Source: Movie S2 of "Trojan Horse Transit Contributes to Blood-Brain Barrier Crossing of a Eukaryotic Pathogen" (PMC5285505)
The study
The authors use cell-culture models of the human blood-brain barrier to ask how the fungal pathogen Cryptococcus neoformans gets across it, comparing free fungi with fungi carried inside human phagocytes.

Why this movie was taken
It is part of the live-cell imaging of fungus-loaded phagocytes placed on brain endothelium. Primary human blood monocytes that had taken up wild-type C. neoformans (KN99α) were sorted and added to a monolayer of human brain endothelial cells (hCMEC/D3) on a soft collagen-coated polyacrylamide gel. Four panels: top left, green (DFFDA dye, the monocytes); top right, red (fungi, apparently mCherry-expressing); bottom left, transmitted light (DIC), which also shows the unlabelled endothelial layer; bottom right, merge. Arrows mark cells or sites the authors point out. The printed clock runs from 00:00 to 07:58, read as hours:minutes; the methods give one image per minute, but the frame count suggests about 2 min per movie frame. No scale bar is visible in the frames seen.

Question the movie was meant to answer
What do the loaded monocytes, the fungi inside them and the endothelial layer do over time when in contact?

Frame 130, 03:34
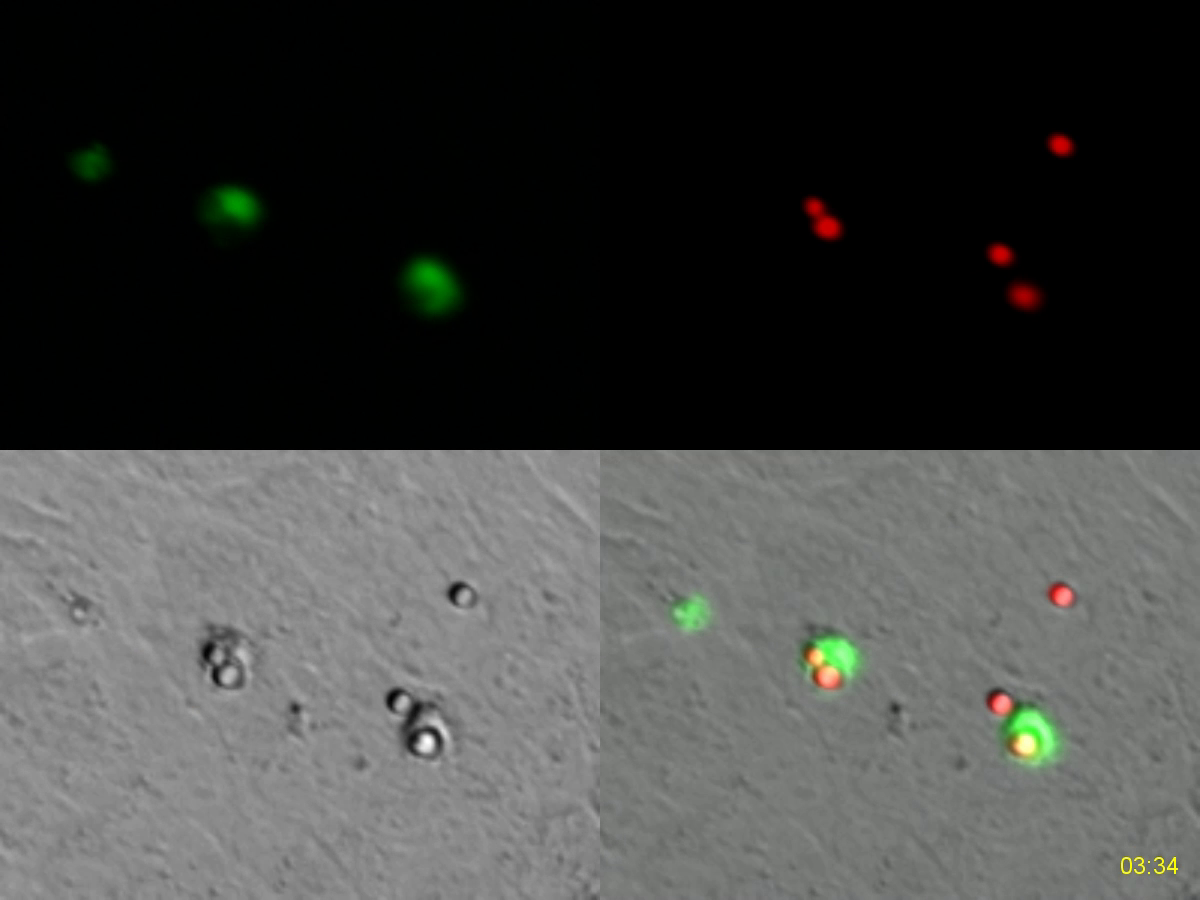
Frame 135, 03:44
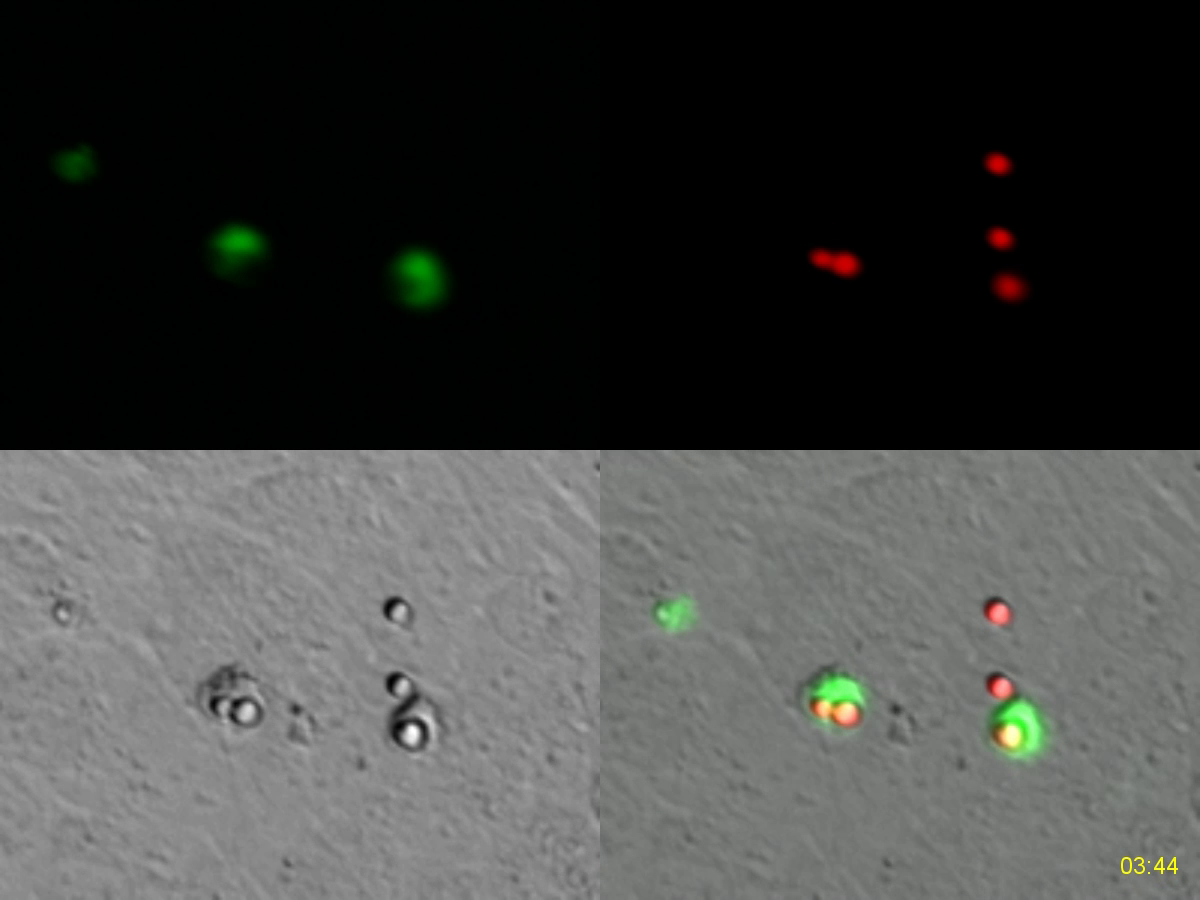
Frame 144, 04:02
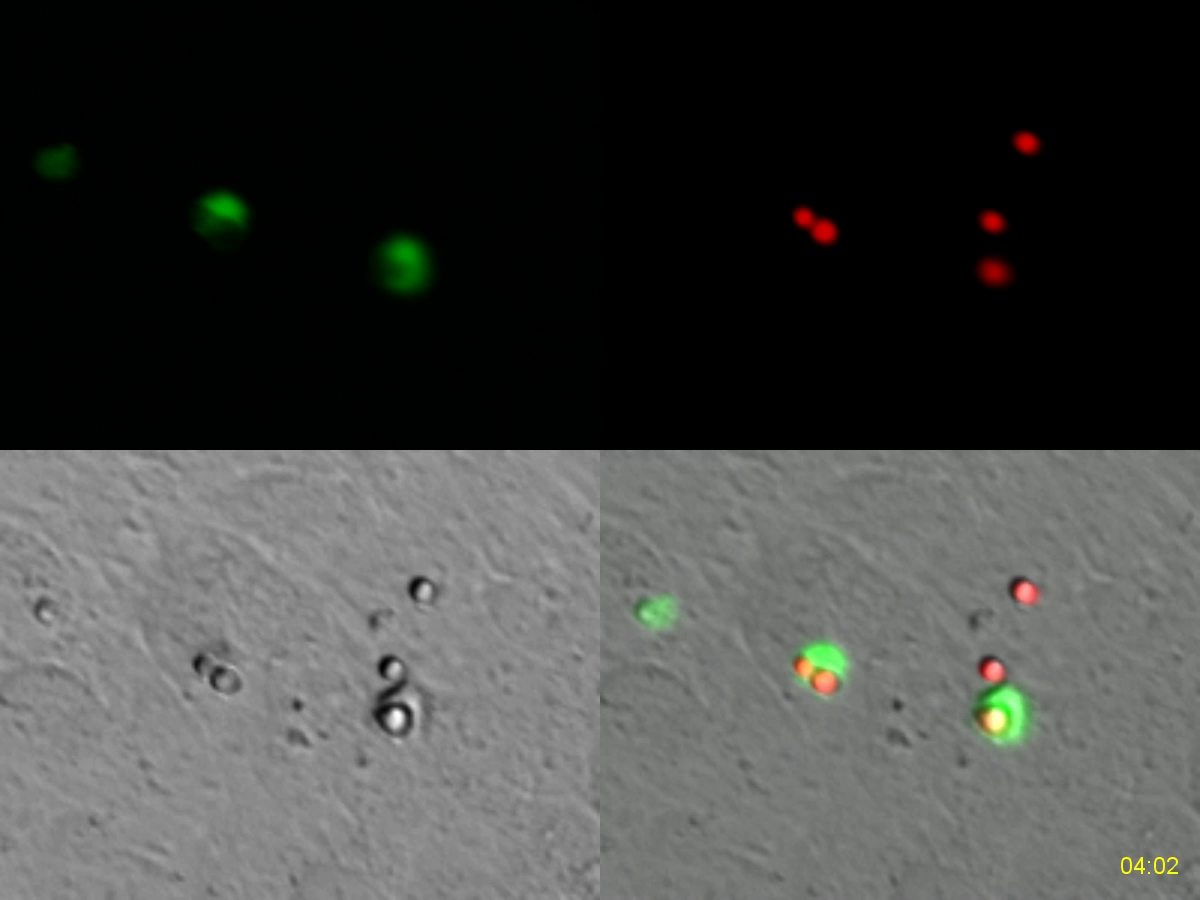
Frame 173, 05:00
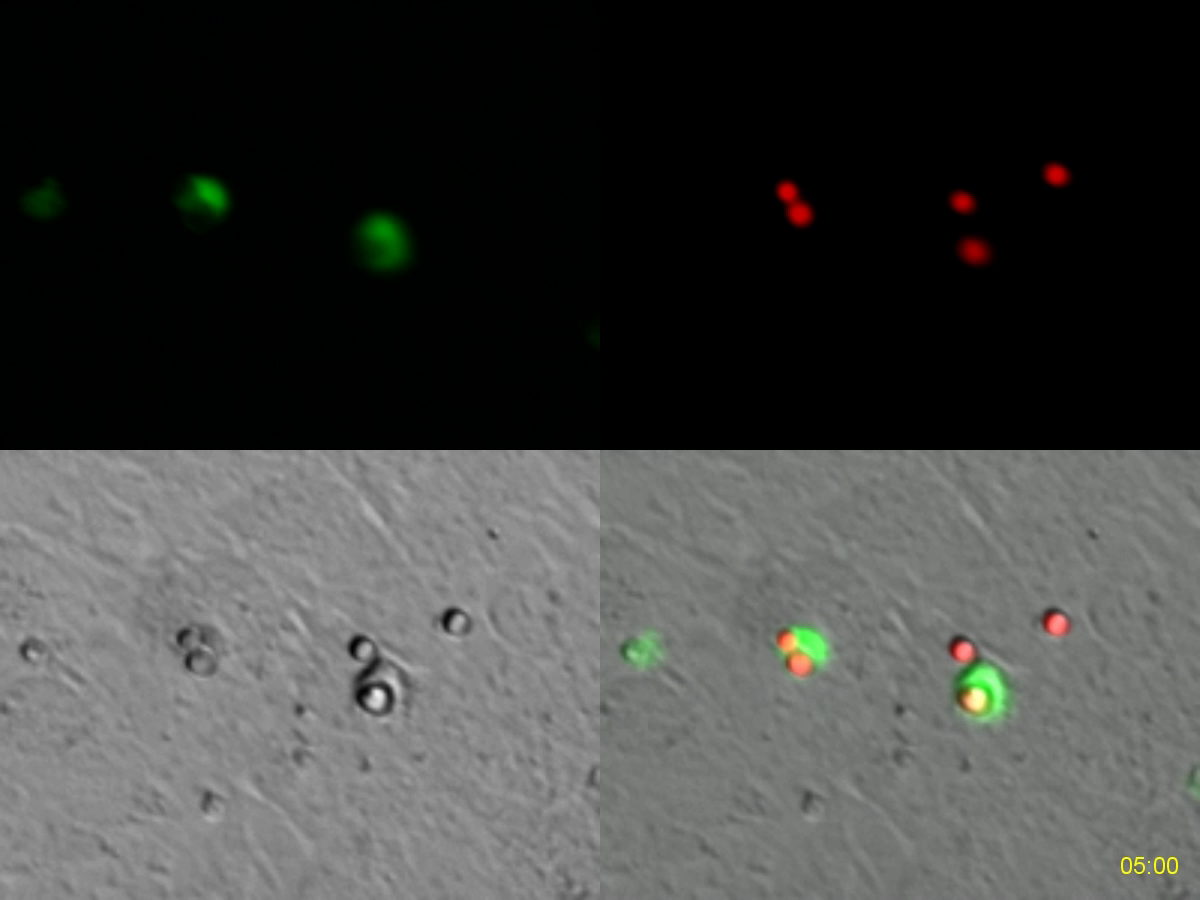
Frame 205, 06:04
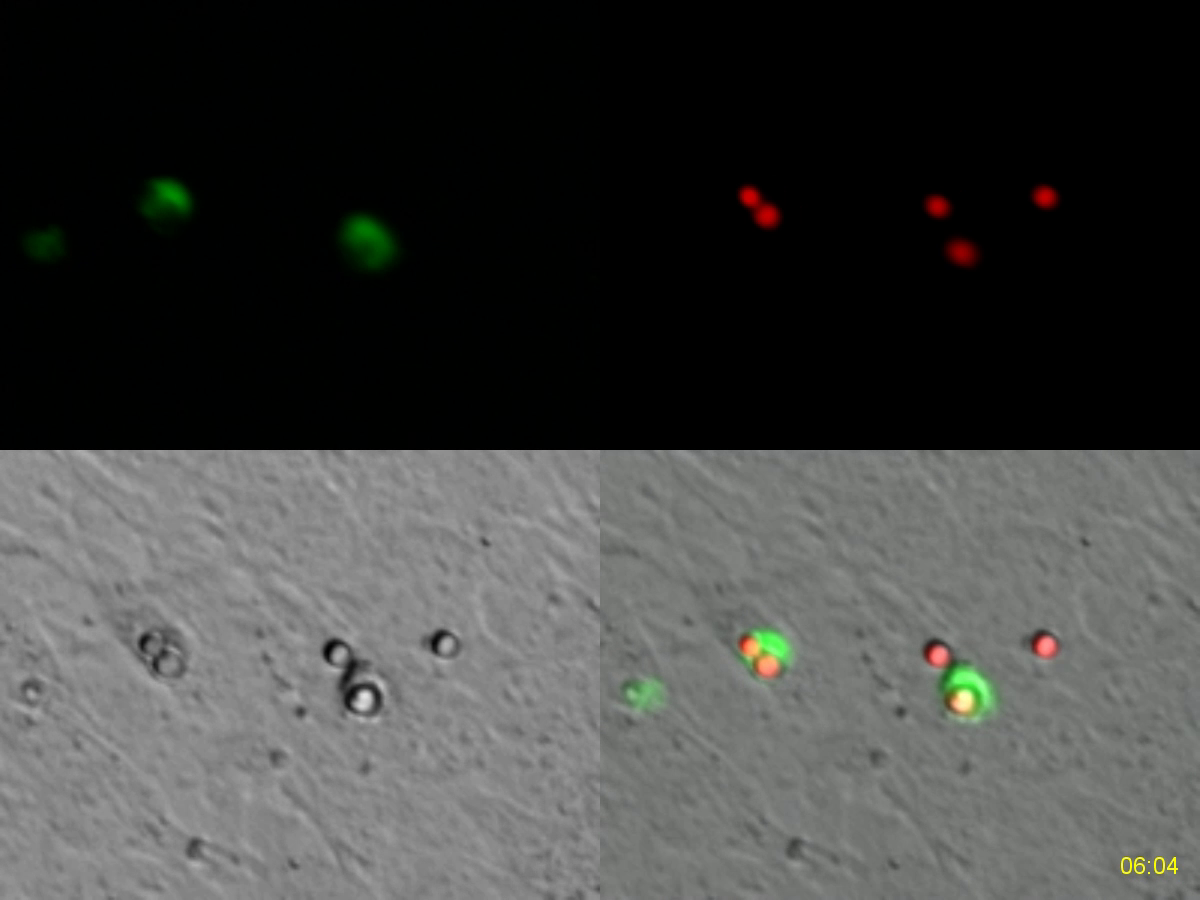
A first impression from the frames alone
A loaded monocyte lastingly loses its on-top DIC relief and brightens, with both fungi aboard: probable entry into or under the endothelium. Seen: the crisp rim vanishes between about 03:52 and 04:00. Only a dull, low-relief outline returns, and it lasts to 07:58. DFFDA stays compact, briefly brightens and is retained. The rounded monocyte nearby keeps its bright relief for more than two further hours, so a global focus shift is unlikely. Established: leukocytes lose phase or DIC brightness once beneath endothelium. Inference: the monocyte carried a bulky two-body cargo through or into the layer without lysis or expulsion. Tight flattening on top is the main alternative, although the DFFDA footprint does not widen when the rim goes.

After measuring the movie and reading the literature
Fungus-loaded immune cell sinks into blood-vessel lining
About four hours in, one human immune cell carrying two fungi abruptly and lastingly loses its raised look while keeping its fungi, which is the crossing of a brain blood-vessel cell layer that the paper's authors already point out and show in a figure.

No z-stack, endothelial label or junction label exists for this movie, so depth and route cannot be tested here. What can be tested is whether the loss of relief is real, local and lasting, and it is.

The first reader picked out a monocyte carrying two joined fungi that loses its crisp, raised look near four hours. In one of one arrowed cell, DIC contrast centred on the fungi falls from 45.8 at frame 139 (03:52) to 32.8 at frame 145 and a mean of 27.2 over frames 153-173, while the loaded neighbour and two free fungi do not fall by more than 2%. It stays between about 27 and 35 to the end. No frames repeat in the window.

The order is clear. Ruffling appears from about frame 110, the cell rounds into a ring by 138, the rim goes between 140 and 144, and a dull outline with both fungi remains. The dye peak rises from 144 to 196 while its area shrinks 16% and its total, against the neighbour, changes by 3%. The brightening is therefore compaction or a move into focus. The red total drops only 3.5%, so no fungus is lost.

Several numbers are less tidy. Contrast had drifted down before the event, rose just before it, and later recovers partly to 35. The neighbour's own fungus dulls by about 19% in the last hour without an evident crossing. DIC contrast is thus a guide to depth, not a gauge.

Movie S3, also labelled as crossing, shows the same change in its loaded cell and not in the neighbours, on top of a slow earlier drift. Movie S7, the authors' stuck cell, drifts but ends at or above its starting contrast.

Passage of this monocyte beneath the endothelium fits best. Lodging inside an endothelial cell cannot be told apart; flattening on top fits poorly, because the dye footprint shrinks and the stiff fungi dull too.

None of this is new. Fig. 5B shows this very cell at 00:02, 03:38, 03:54 and 04:04, and the text says that after transmigration the fungi are seen 'with a marked loss of refractility', still in the original phagocyte. The movie legend says the same of the arrows. Pore formation through the cell body is the authors' claim and was not tested here. The first reader saw correctly and inferred correctly, but rediscovered the movie's stated result.

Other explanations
1. Lodged inside, or covered by, an endothelial cell without reaching the basal side (about 10%). For: optically alike; the authors describe host membranes extending round the cell; a faint large outline surrounds the site at frames 146-162. Against: no measurement here separates it; for it to be the less usual course for monocytes is background knowledge. 
2. Flattening on the apical surface (about 8%). For: a spread cell loses its rim, and the neighbour's fungus dulls from 52.9 to 42.7 late, as its cell changes shape. Against: that loss is about 19% over an hour, against 35-40% in about 12-25 min; dye area falls 16% rather than widening. 
3. Focus shift, display scaling or repeats (about 1%). Against: 3 of 3 controls steady, no repeats. 
4. Lysis or expulsion (about 1%). Against: green relative to neighbour 0.747 to 0.769 and red sum falls only 3.5%; two fungi stay in the cell to the end.

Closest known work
PMC5285505 (opened; the source) is the nearest: same cell, same event, same loss of refractility, same conclusion. What is left beyond it is only a contrast trace and the short rise in peak dye. PMC4344232 (opened, passages only): NK cells scored as moving underneath an endothelial monolayer in live movies, route by VE-cadherin staining, on glass and polyacrylamide; no fungal cargo. PMC5730104 and PMC4761181 (not opened; openings read): phagocytes as Trojan horses, and monocyte transmigration across Cryptococcus-infected brain endothelium.

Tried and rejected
Global focus shift (3 of 3 controls steady); repeated frames (only arrow freezes); true dye gain (sum relative to neighbour +3%); loss of a fungus (red sum -3.5%); spreading on top (dye area falls). My earlier wording that the neighbour's fungus keeps its contrast to the end was too strong: it dulls by about 19% late. The first script ran out of memory, and the cut-off end of a check was rerun in a check.

